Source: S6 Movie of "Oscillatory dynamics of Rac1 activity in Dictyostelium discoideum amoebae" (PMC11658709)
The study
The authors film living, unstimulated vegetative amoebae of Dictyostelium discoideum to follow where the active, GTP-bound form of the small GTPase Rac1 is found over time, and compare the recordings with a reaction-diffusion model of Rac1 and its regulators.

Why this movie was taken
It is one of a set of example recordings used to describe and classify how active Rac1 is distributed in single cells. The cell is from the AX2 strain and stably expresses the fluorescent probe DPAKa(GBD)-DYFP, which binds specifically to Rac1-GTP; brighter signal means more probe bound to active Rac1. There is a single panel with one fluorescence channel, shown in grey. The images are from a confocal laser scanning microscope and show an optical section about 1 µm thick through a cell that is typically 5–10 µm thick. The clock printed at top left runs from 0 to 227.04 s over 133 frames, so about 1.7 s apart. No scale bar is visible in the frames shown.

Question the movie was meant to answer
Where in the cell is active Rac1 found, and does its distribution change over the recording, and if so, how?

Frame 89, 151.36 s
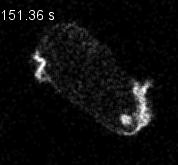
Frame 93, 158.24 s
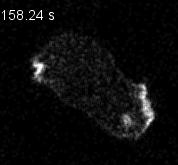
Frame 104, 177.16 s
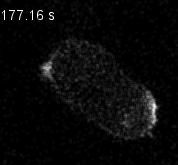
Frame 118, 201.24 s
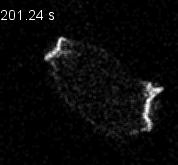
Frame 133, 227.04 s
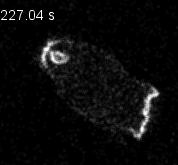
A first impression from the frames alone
Rac1-GTP re-ignites beside its last active patch, on cortex that had been silent for about 45 s. Seen: the old patch keeps fading from 177 s and is almost gone by about 193 s. A broad signal then appears on adjacent membrane (194 s) and is a strong, sharp arc by 198-200 s, while the lower domain stays strong. Inference: recently active membrane may be briefly refractory (lingering GAP or depleted GEF) while rested membrane can fire again, so this end behaves as an excitable site and not as a fixed domain that dims and recovers. Re-ignition without loss at the other end also argues against strict winner-takes-all competition. This is one event, and membrane drift blurs the exact positions.

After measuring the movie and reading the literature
Active Rac1 end dies, then relights nearby
In one filmed amoeba, the last patch of active Rac1 at one end fades and a separate patch lights up a few micrometres away and folds inwards; this looks like one drinking cup following another, although that was not tested, and gives no good evidence that recently active membrane is briefly unable to fire.

First, what could not be tested: whether the patches are macropinocytic cups (no actin or fluid marker), whether they connect outside the optical plane (no 3D data), and whether one piece of membrane is refractory (no membrane tracking or local activation). The finding is one event in one cell.

The cell carries active Rac1 at two opposite ends. From about 145 s the upper end shrinks: the top stretch goes dark, the end pulls back, and a folded patch collapses to a spot that fades. At 194 s a new signal appears at the same end, first blurred and within about 4 s a bright sharp arc. This is confirmed. In frame 114 the fading spot and the new signal are both visible, 26 pixels apart, roughly 3-4 micrometres, while the body hardly moves. The old patch did not slide in this plane, and bleaching, saturation and repeated frames do not explain it. The position had been quiet for 48-52 s. Two details differ from the first report: most of the lost top stretch stays dark, and the other end falls to about 55% and partly recovers.

The refractory reading is not supported. The flanks had typically been silent for over 100 s and did not fire. Over 26 domain starts the silent interval of the chosen site was no longer than at random sites (mean rank 0.41, p = 0.12). The test is crude: cells turn, starts are not independent, and it missed the one similar event seen by eye, in S2, where an end relights within seconds (1 of 5 other movies).

A plainer account is that one macropinocytic cup followed another. The new arc folds inwards and ends as a closed ring at 227 s, and active Rac marks cups that split, start de novo, fail and fade in vegetative Ax2 cells. Against it, no vesicle was seen when the old patch collapsed, so the first cup would have failed. The blur before the arc may mean a start outside the section, and a continuous domain there remains possible.

The paper calls this its only stationary dipole and says the domains keep their positions. The stills in S1C Fig skip the dim phase, but the kymograph in S4C Fig plots the loss and displaced return beside a constant simulation, without comment. A model with both local inhibition and memory exists for pseudopods. What remains is small: in this one cell a pole called stationary is rebuilt by a second domain. Membrane-tracked 3D recordings of several two-ended cells would show whether that is general.

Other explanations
1. Local refractoriness, rested membrane fires (the reader's reading), about 10% as the cause of placement. For: the new site is beside and not on the old patch, quiet about 48-52 s. Against: flanks quiet for longer did not fire (median silence of inactive sites 103-111 s; chosen site ranks 0.38-0.42) and the pooled rank of 26 starts is 0.41. The needed tests (membrane tracking, local activation) could not be run; the rank test is too crude to exclude a short refractory time. 
2. Local memory or polarity axis (recently active cortex more excitable), about 12% on its own, and compatible with the cup reading. For: relighting at the same pole. Against: pooled bias not significant (p = 0.12). 
3. One continuous domain that left the thin section and came back through the dorsal or ventral surface, about 15%. For: blur in frames 111-113; about 1 um section of a 5-10 um cell. Against: the two sites are separate in frame 114; this says nothing about a link outside the plane. 
4. Membrane drift, display scaling or bleaching, about 3%. 
Winner-takes-all: two domains coexist for about 140 s before the event, so relighting adds little. Both ends dim and recover over similar times; a shared influence is possible, untested.

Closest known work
Nearest: PMC5154761 (opened): active Rac with Ras and PIP3 patches in macropinocytic cups of vegetative Ax2 cells; new cups arise by splitting or de novo. Same strain and stage; differs in being 3D, and the passages read describe no two-ended cell whose Rac1 end dies and relights. 
PMC7614961 (opened): cup domains start small, expand, close, fade and are extinguished; PIP3 rather than Rac. 
PMC3310873 (opened): excitable cortex model with a local inhibitor that gives a refractory zone and a longer local memory that makes recently active cortex more excitable; pseudopods, not Rac1. It already holds the reader's idea and its counterpart. 
PMC2668753 (opened): split pseudopods start near an existing one at about 55-60 degrees, de novo ones in nearly random directions. 
PMC7465517 (opened): excitable Ras patches lasting about 16 s, memory of pseudopod position. 
PMC6432713, PMC6413885, PMC10933043 (search openings only): excitable Ras and cortical waves. 
What is left as new: only that the paper's one stationary dipole contains such a turnover at one end, and that is plotted in its own S4C Fig.

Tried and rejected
Sliding of the old patch in this plane (both seen at once); bleaching, saturation, spliced frames; preference of new domains for longer-rested cortex (26 starts, mean rank 0.41, p = 0.12; the same detector finds the main event). Limits: kymographs are not membrane-registered, so rotation and retraction blur this test; starts within one cell are not independent; the detector missed the S2 event at the pooled threshold (it appears at the stricter one), so it is not fully sensitive. A first version of the detector crashed and was replaced.

